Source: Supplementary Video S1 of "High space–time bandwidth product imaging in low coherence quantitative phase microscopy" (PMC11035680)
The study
The authors combine filtered white-light interference microscopy (632 nm, 10 nm bandwidth, Linnik set-up) with a method that computes a phase map from a single interferogram, and test it on fabricated structures, fixed cells and live cells.

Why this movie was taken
It is the raw recording for the long-term live-cell test. Unlabelled, untreated living human osteosarcoma U2OS cells on a reflecting silicon wafer, under a coverslip at room temperature, were filmed with a 60x/1.2NA objective. There is one panel, in grey: raw interference intensity (bar 0 to 1), not a phase map and not fluorescence. The curved stripes are interference fringes; their overall curvature comes from using different objectives in the object and reference arms. Local differences in optical path (thickness and refractive index) shift or bend the fringes. One frame was taken every 30 s for almost 3 h; no clock is printed. Scale bar 20 µm.

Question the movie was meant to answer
What, if anything, changes in the fringe pattern over living cells during hours of recording, and where?

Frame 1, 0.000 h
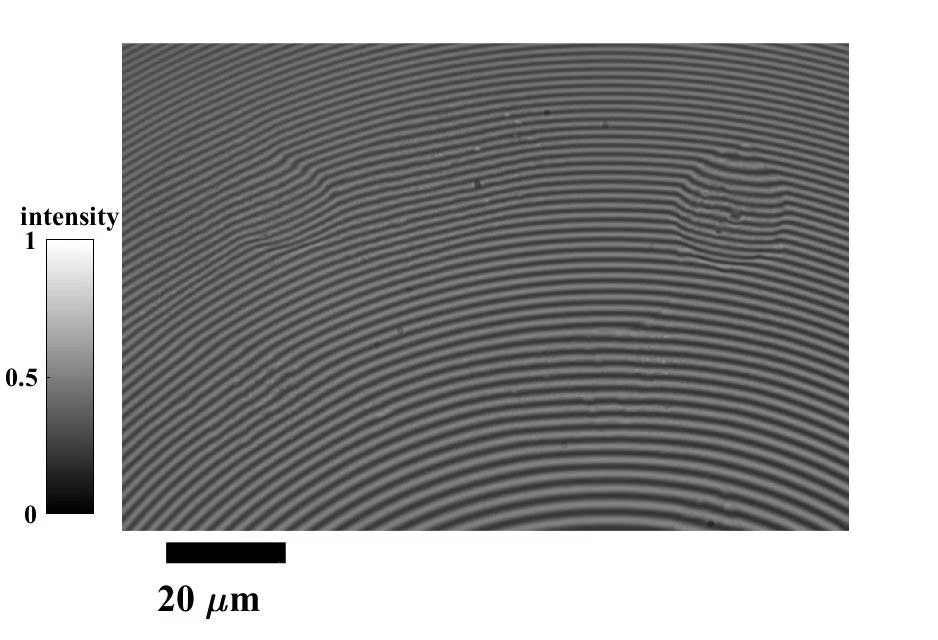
U2OS osteosarcoma cells are adherent cells that spread through actin-rich lamellae and focal adhesions, and stay round and tall where adhesion is weak. Protein, lipid and nucleic acid raise the refractive index above that of the medium, so phase reports dry mass per area [PMC7463699]; reflection from the wafer sends light through each cell twice. Spreading should lower and widen a cell's phase, while loss should lower its total.

The fringes, read as phase, show six cells at different stages of spreading. The compact dense domain is a whole, isolated rounded cell: steep-sided, about 16 µm across at mid-height, near 6 rad, with dense inclusions and small outgrowths on its border. The sloping region is a second rounded cell, also near 6 rad, pressed between a thinner elongated cell and an oval cell of about 4 rad. The oval cell's gentle slope makes it easy to miss in the raw fringes. Two flat cells reach only about 2 rad; the one nearest the isolated cell makes the lower grainy patch. Bare wafer separates the elongated cell from the other flat cell.

Whether the round cells are still spreading after plating, are in or leaving mitosis, or are poorly attached cannot be told. Nor can one frame show motion or viability.

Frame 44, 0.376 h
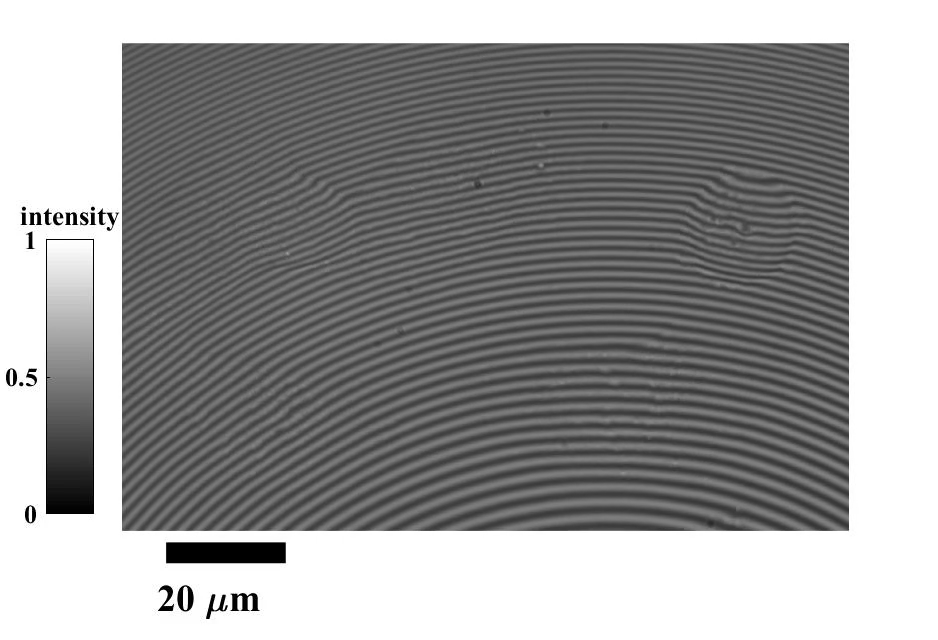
The second rounded cell is already flattening: its peak phase falls from about 6.2 to 5.65 rad in 23 minutes, and its elongated neighbour thins too. The combined phase of the four clustered cells stays nearly constant while their footprint grows slightly, which fits spreading of existing dry mass rather than loss. The bare strip between the elongated cell and the flat cell nearest it begins to close.

All the cells shift together by about 3 µm, while several dark specks stay fixed in the image. That is sample drift, with the specks being dust in the optics, rather than cells migrating in step.

The isolated rounded cell keeps its diameter and its cluster of inclusions, but its border is active. Outgrowths of 2–3 µm appear and disappear at changing places within about a minute, as blebs do in other cells, where they retract over 1–2 minutes [PMC4632591]. Blebs driven by cortical actomyosin are the likely reading, although other short protrusions could look alike at this resolution.

In the flat cells and at the outer edge of the oval cell, grains appear and vanish between views. They are probably vesicles or mitochondria, but passing fringes also switch contrast, so only tracked displacement would show transport.

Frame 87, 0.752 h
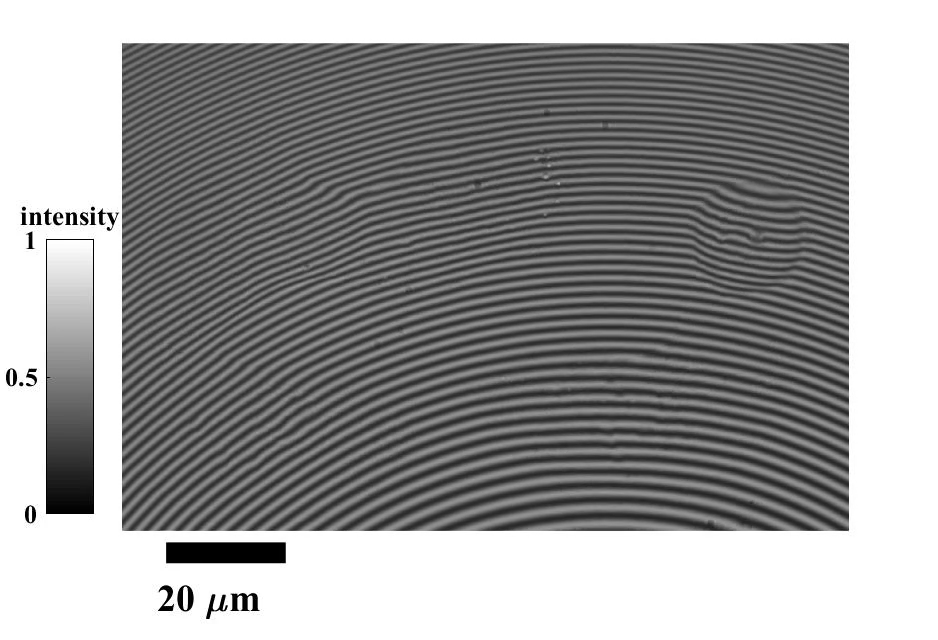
The second rounded cell continues to flatten, its peak phase falling from about 5.65 to 5.2 rad, while the cluster's total phase holds and its footprint widens. The elongated cell also lowers, and the gap between it and the flat cell nearest it now carries some phase, so their margins are meeting or overlapping. Spreading through adhesion and actin protrusion would explain this, though no label reports either.

All cells have shifted together by roughly another 2 µm, more slowly than before, so the sample drift is settling. The isolated rounded cell stays tall and round, with blebs still coming and going at its border. One dark, dense body now stands out among its inclusions; its neighbours lose contrast around an abrupt change in the optics, so their loss is not shown.

The thin cytoplasm looks calmer from about 0.59 h, but this does not mean organelles stopped: fringe contrast rises suddenly across the whole field, probably because focus or alignment was adjusted. A short row of bright grains becomes prominent at the outer edge of the oval cell, facing the isolated cell. These are probably vesicles or lipid droplets in peripheral cytoplasm, or particles held at the cell edge.

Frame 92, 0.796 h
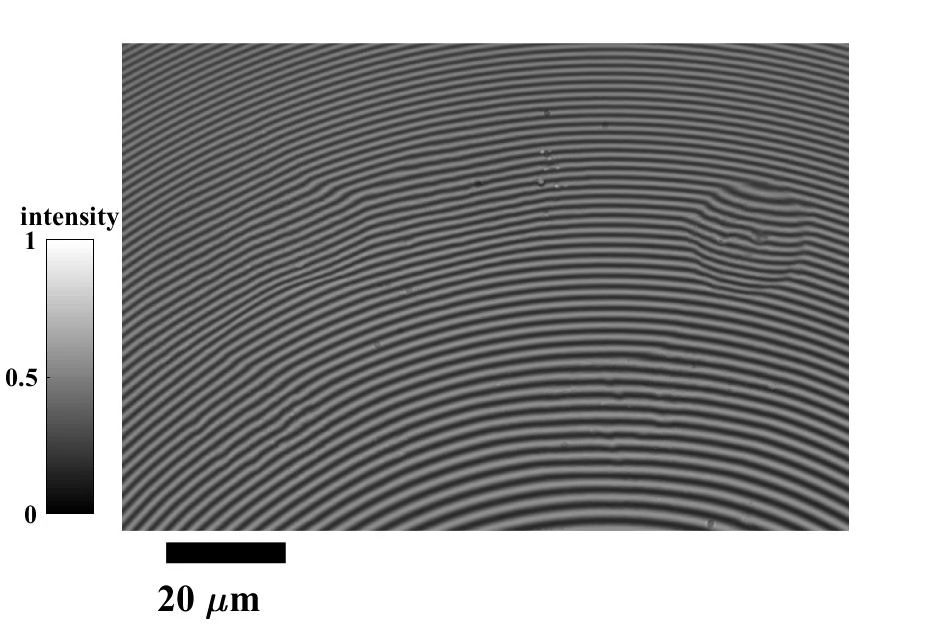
The cells hold their overall layout over these 2.6 minutes. The second rounded cell lowers by only about 0.04 rad, too little to stand out alone but in line with the flattening of the previous 45 minutes. The isolated rounded cell keeps its dense core and diameter while small blebs change along its border. Drift amounts to about 0.2 µm.

Most of the row at the oval cell's outer edge stays in place while individual grains brighten or fade; the lowest almost disappears. Its largest grain, however, probably shifts about a micrometre toward the oval cell's body while part of it turns from bright to dark. A step that small fits a granule jiggling in crowded cytoplasm, and it argues against fast transport. The flat cell nearest the isolated one keeps its main disturbances in place.

The fringes shift slightly across the field, and even a stationary speck changes contrast as they pass, so a grain that fades has not necessarily left.

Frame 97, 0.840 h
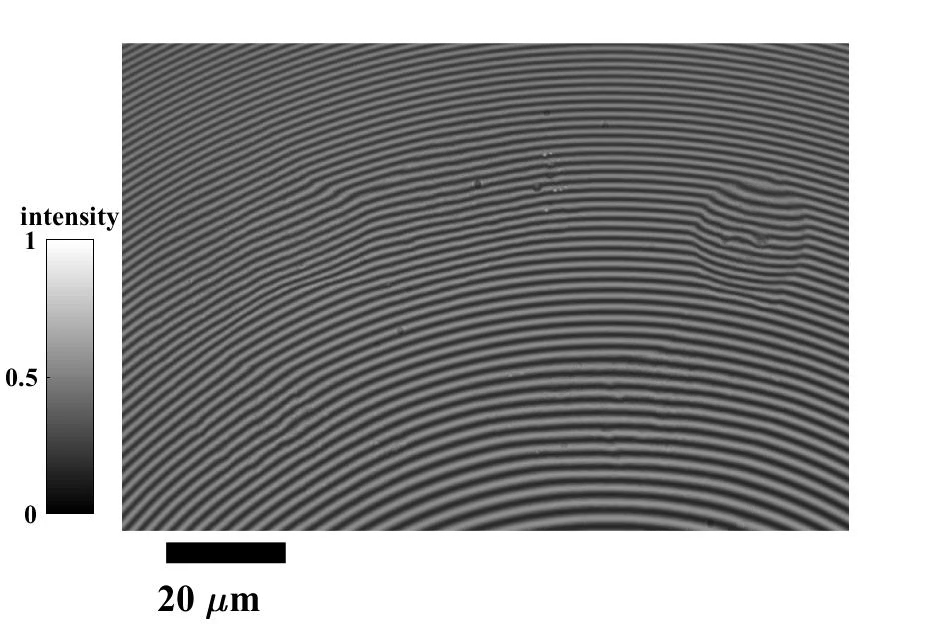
The cells keep their layout over these 2.6 minutes. The second rounded cell again lowers by about 0.04 rad, a change visible only as part of its longer flattening. The isolated rounded cell keeps its core and its dark body, and blebs still rise and sink around its border, so its cortex appears to stay active.

The largest grain of the row creeps about another micrometre toward the oval cell's body by 0.805 h and then pauses, now mostly dark. It has probably travelled about 2 µm since 0.752 h while its neighbours moved far less, so neither drift nor fringe phase alone explains it; confined diffusion or a short pull on a vesicle would.

The other grains stay in their row, and the lowest, almost lost before, is visible again at about the same place. It was therefore hidden by fringe contrast rather than carried away, which suggests crowded or tethered organelles. The flat cell nearest the isolated one keeps its disturbances in place while small grains flicker.

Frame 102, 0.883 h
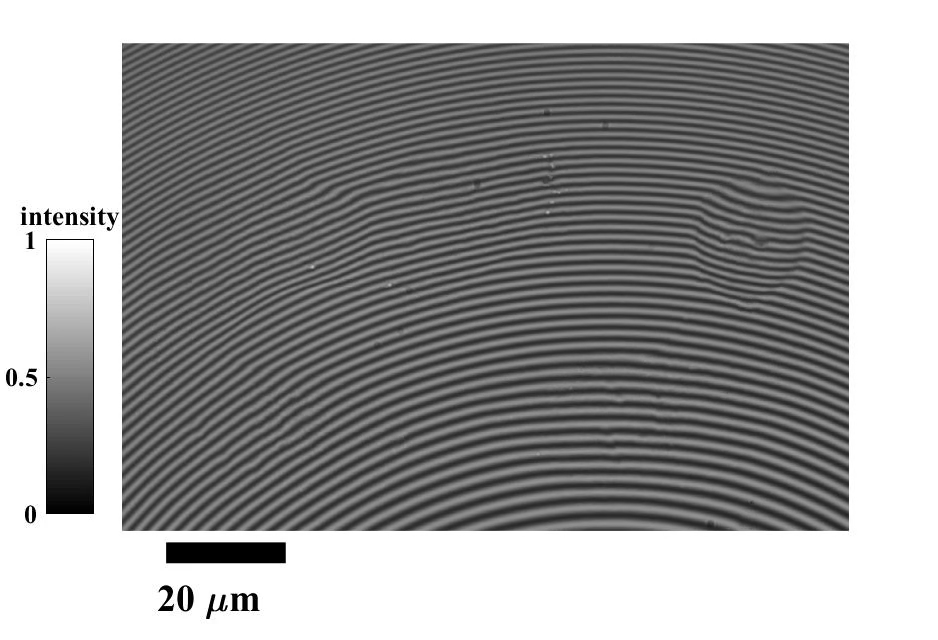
The row's largest grain, which had crept toward the oval cell's body, now returns. It shifts about 2 µm back toward the row over 2.6 minutes, mostly in the first half, while other row grains and a nearby fixed speck stay put. Its average speed, near 0.01 µm/s, is far below the roughly 1 µm/s of active motor transport in other cells, and the reversal fits confined diffusion better than a directed run. Halting transport of a vesicle, or a loose particle at the cell edge, remains possible.

Two bright grains emerge along the lower flank, one at the second rounded cell and one nearer the oval cell. They are probably small refractile organelles coming into focus or into fringe contrast, since no arrival path is seen.

The second rounded cell is now near 5.1 rad, more than 1 rad below its start, and its elongated neighbour has thinned with it, so flattening continues. The isolated rounded cell shows no such loss; the changes at its border are blebs rather than spreading.

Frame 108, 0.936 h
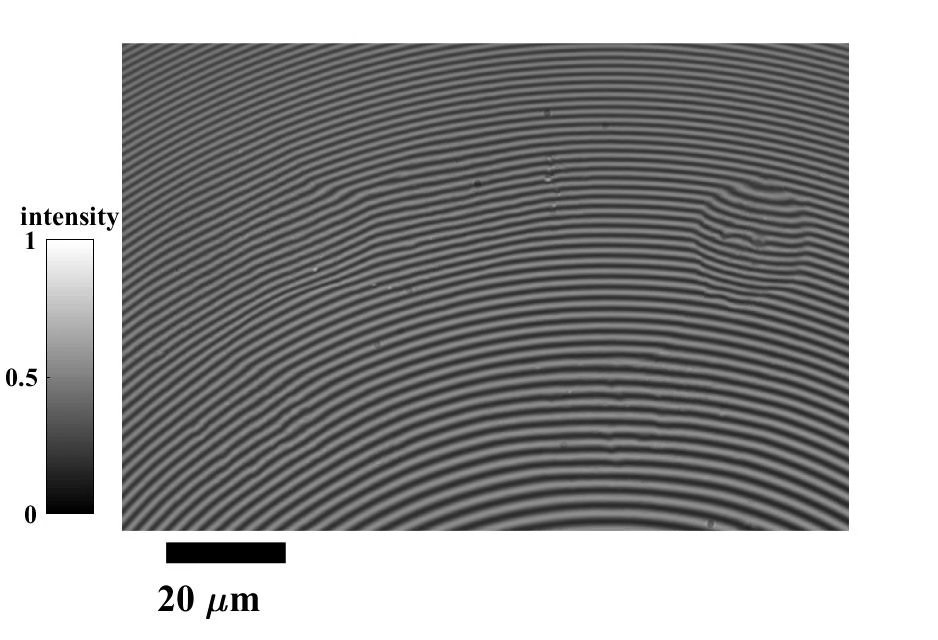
The second rounded cell keeps flattening, its peak phase slipping from about 5.1 to 5.0 rad over these 3.2 minutes. The isolated rounded cell stays tall with the same diameter and no sign of swelling or detachment.

The grain that returned to the row now holds its place to within about half a micrometre. Its earlier travel was therefore not the start of sustained transport; a confined vesicle fits better, though a particle that has settled at the cell edge would too.

The lowest grain of the row stays put until about 0.93 h and then fades while a grain higher up brightens. Meanwhile the fringes shift, turning even a fixed dark speck pale, so neither loss nor transfer of an organelle is shown. The dark spot that becomes visible over the flat cell nearest the isolated one sits at a site that does not drift with the cells. It is dust in the optics revealed by the fringes, not an organelle entering focus.

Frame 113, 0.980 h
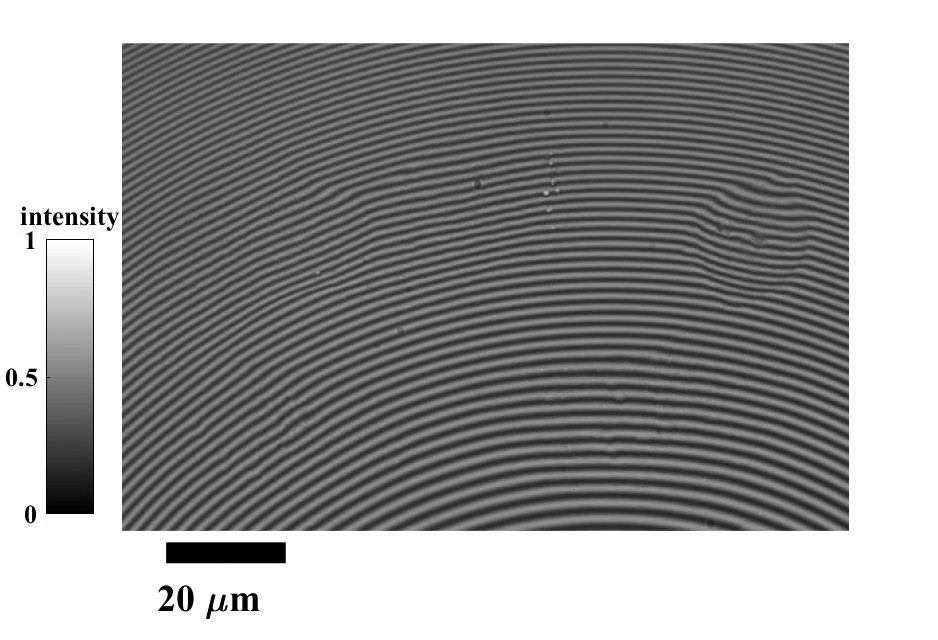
The second rounded cell lowers slightly again, to about 4.9 rad, as its spreading continues at an almost steady rate. The isolated rounded cell keeps its border, height and dense body, so there is no sign of lysis or detachment. One inclusion near its inner edge turns from bright to dark without clear displacement, which points to fringe phase rather than a change in its material.

The row's largest grain probably moves again: between 0.936 and 0.953 h it steps about 2 µm along the row, away from its upper end, through one intermediate position, and then stays. Its earlier excursion was of the same size, so it seems to explore a small zone, as a vesicle held loosely in peripheral cytoplasm would. The row's lowest grain returns near its old position as the fringes shift, and so was hidden rather than carried off. A bright grain on the lower flank of the second rounded cell likewise fades and returns almost in place. Finer organelle jiggling could continue undetected.

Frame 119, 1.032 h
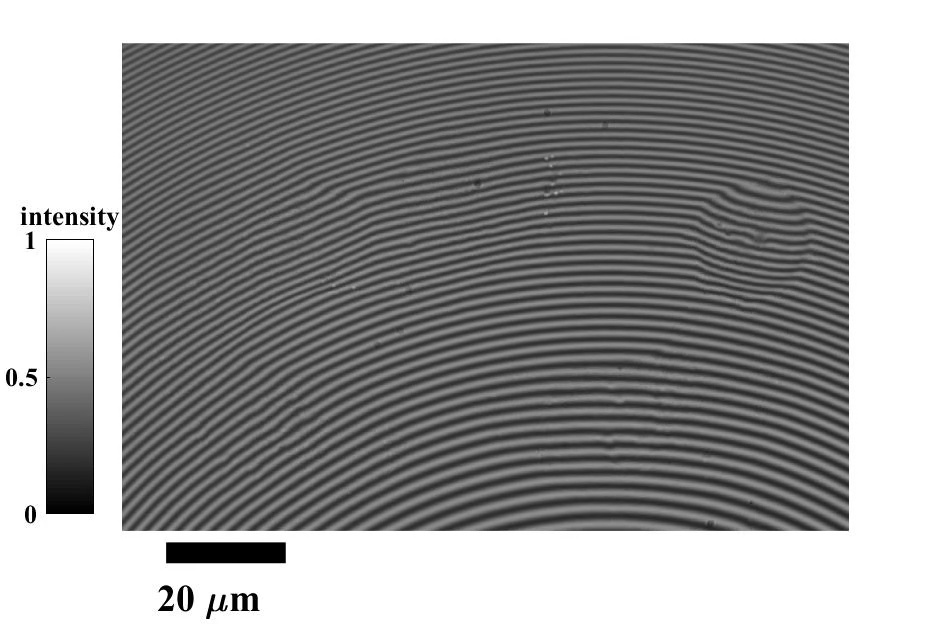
The second rounded cell stays near 4.9 rad over these 3.2 minutes, while the area of high phase it shares with its elongated neighbour shrinks a little further; both are spreading slowly. The isolated rounded cell keeps its diameter and dense core.

A bright grain shows at about 1.006 h near the flat cell nearest the isolated one, and is not found afterwards. The dark body that shows about 12 µm away at 1.015 h is at the site of a speck that stays fixed while the cells drift, so it is dust rather than the same vesicle after a fast run. No motor transport is therefore shown. A second dark body becomes visible at that flat cell's upper edge around 1.015 h and remains there to 1.032 h; it has no visible path and may be an organelle coming into contrast.

Along the lower flank of the second rounded cell, the earlier bright grain is lost and others stand out a few micrometres away. Organelles may be moving or changing focus there, but fringes have crossed them. The row stays in place while its brightness redistributes.

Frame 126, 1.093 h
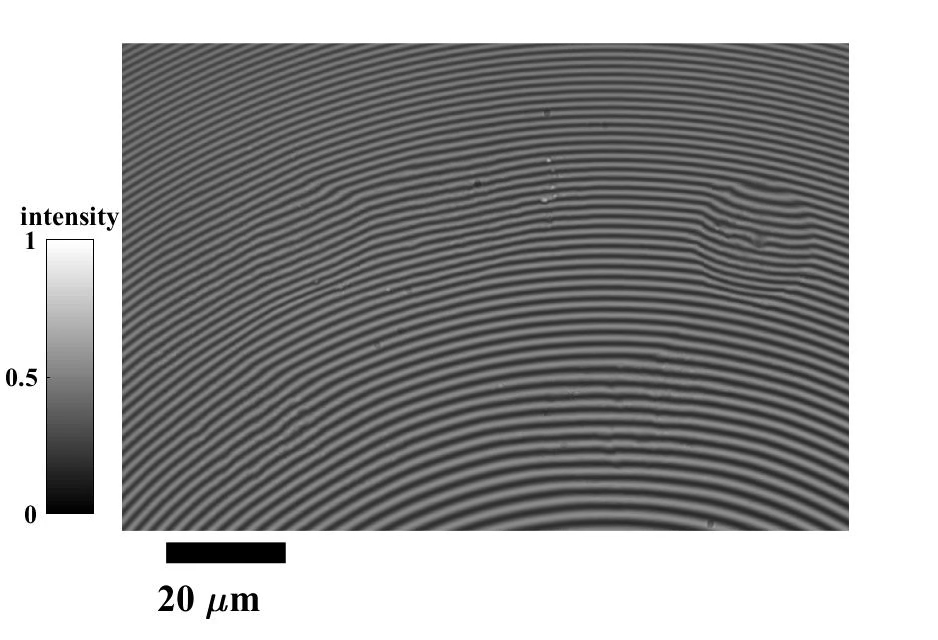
The spread of the left-hand cells goes on slowly: the second rounded cell holds near 4.8 rad, but the area of high phase it shares with its elongated neighbour keeps shrinking, and the join between the elongated cell and the flat cell nearest it thickens slightly. The isolated rounded cell keeps its diameter and core, so swelling, lysis and detachment remain absent.

The dark body at the upper edge of the flat cell nearest the isolated one fades by 1.041 h, so it was a brief sighting. Over the same cell, a dark spot present at 1.085 h is a fixed speck in the optics and is still there at 1.093 h, when another dark grain shows 5–6 µm away. They are therefore two separate things, and no vesicle run is shown. A bright grain nearby stays fixed, as a resting organelle would.

The row's largest grain creeps up to a micrometre farther along the row by 1.067 h. The lowest grain holds its place until 1.085 h, then disappears as the fringes shift, probably hidden again rather than carried away.

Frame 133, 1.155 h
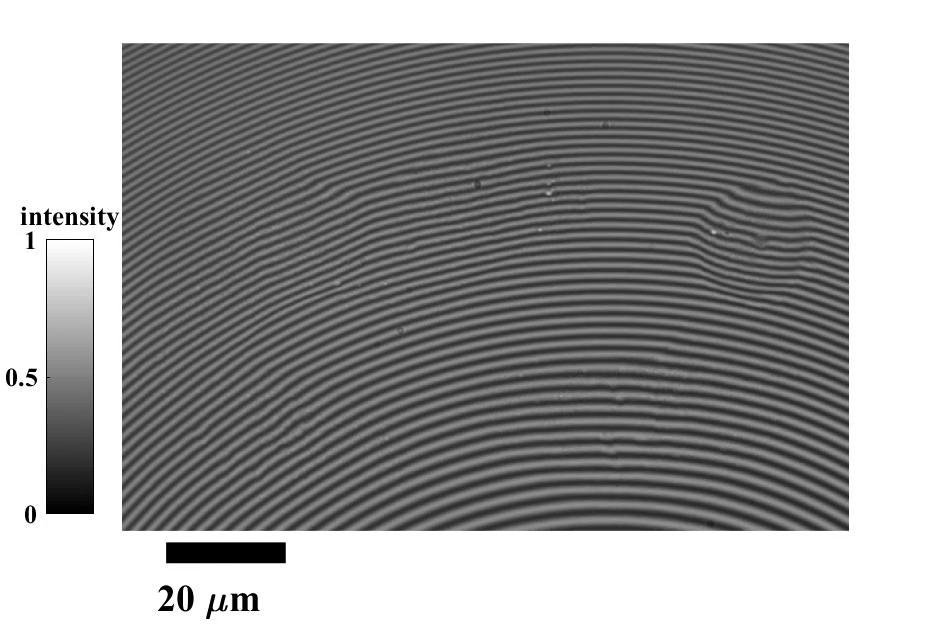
The second rounded cell lowers further, from about 4.84 to 4.77 rad, while the clustered cells' total phase stays constant, so existing dry mass is still being spread rather than lost. The isolated rounded cell stays tall, with short-lived blebs on its border.

By 1.137 h an inclusion near that cell's inner edge stands out brightly within 1–2 µm of where a dark body lay before. Fixed specks change contrast over the same interval, so a shift in fringe phase over one granule explains the change in brightness better than new material. A nucleolus is unlikely so close to the cell's edge.

At the oval cell's outer edge, a bright grain shows a few micrometres below the row at 1.102 h, lies about 1.5 µm farther away at 1.111 h, then reappears intermittently near that spot. The row's lowest grain is visible again alongside it at 1.102 h, so that grain was hidden rather than carried off. If the newcomer is one vesicle, a short step of about 0.05 µm/s followed by a pause fits confined diffusion or halting transport.

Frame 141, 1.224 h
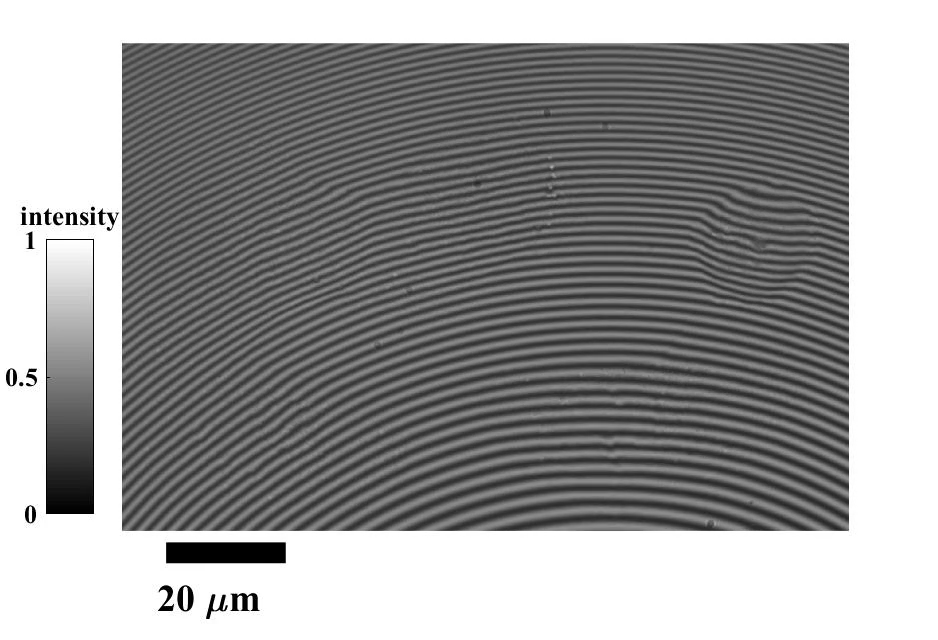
The second rounded cell flattens further, its peak phase falling by about 0.1 to 4.7 rad in 4.1 minutes. The join between its elongated neighbour and the flat cell nearest that neighbour grows thicker, so their margins now meet or overlap over a clear width. The isolated rounded cell keeps its size and core, and the changes along its border are small blebs.

The dark bodies over the bare wafer between the clustered cells and the flat cells do not belong to the cells. Two specks about 4–5 µm apart keep fixed sites while every cell drifts, and the fringes reveal first one and then the other. They are dust in the optics, so the apparent jump is not a vesicle run.

The isolated cell's bright inclusion dims by 1.163 h without leaving its site, which supports a phase change over a granule. More of the row's grains become visible in place from 1.190 h as fringes shift, so recruitment of new organelles need not be invoked.

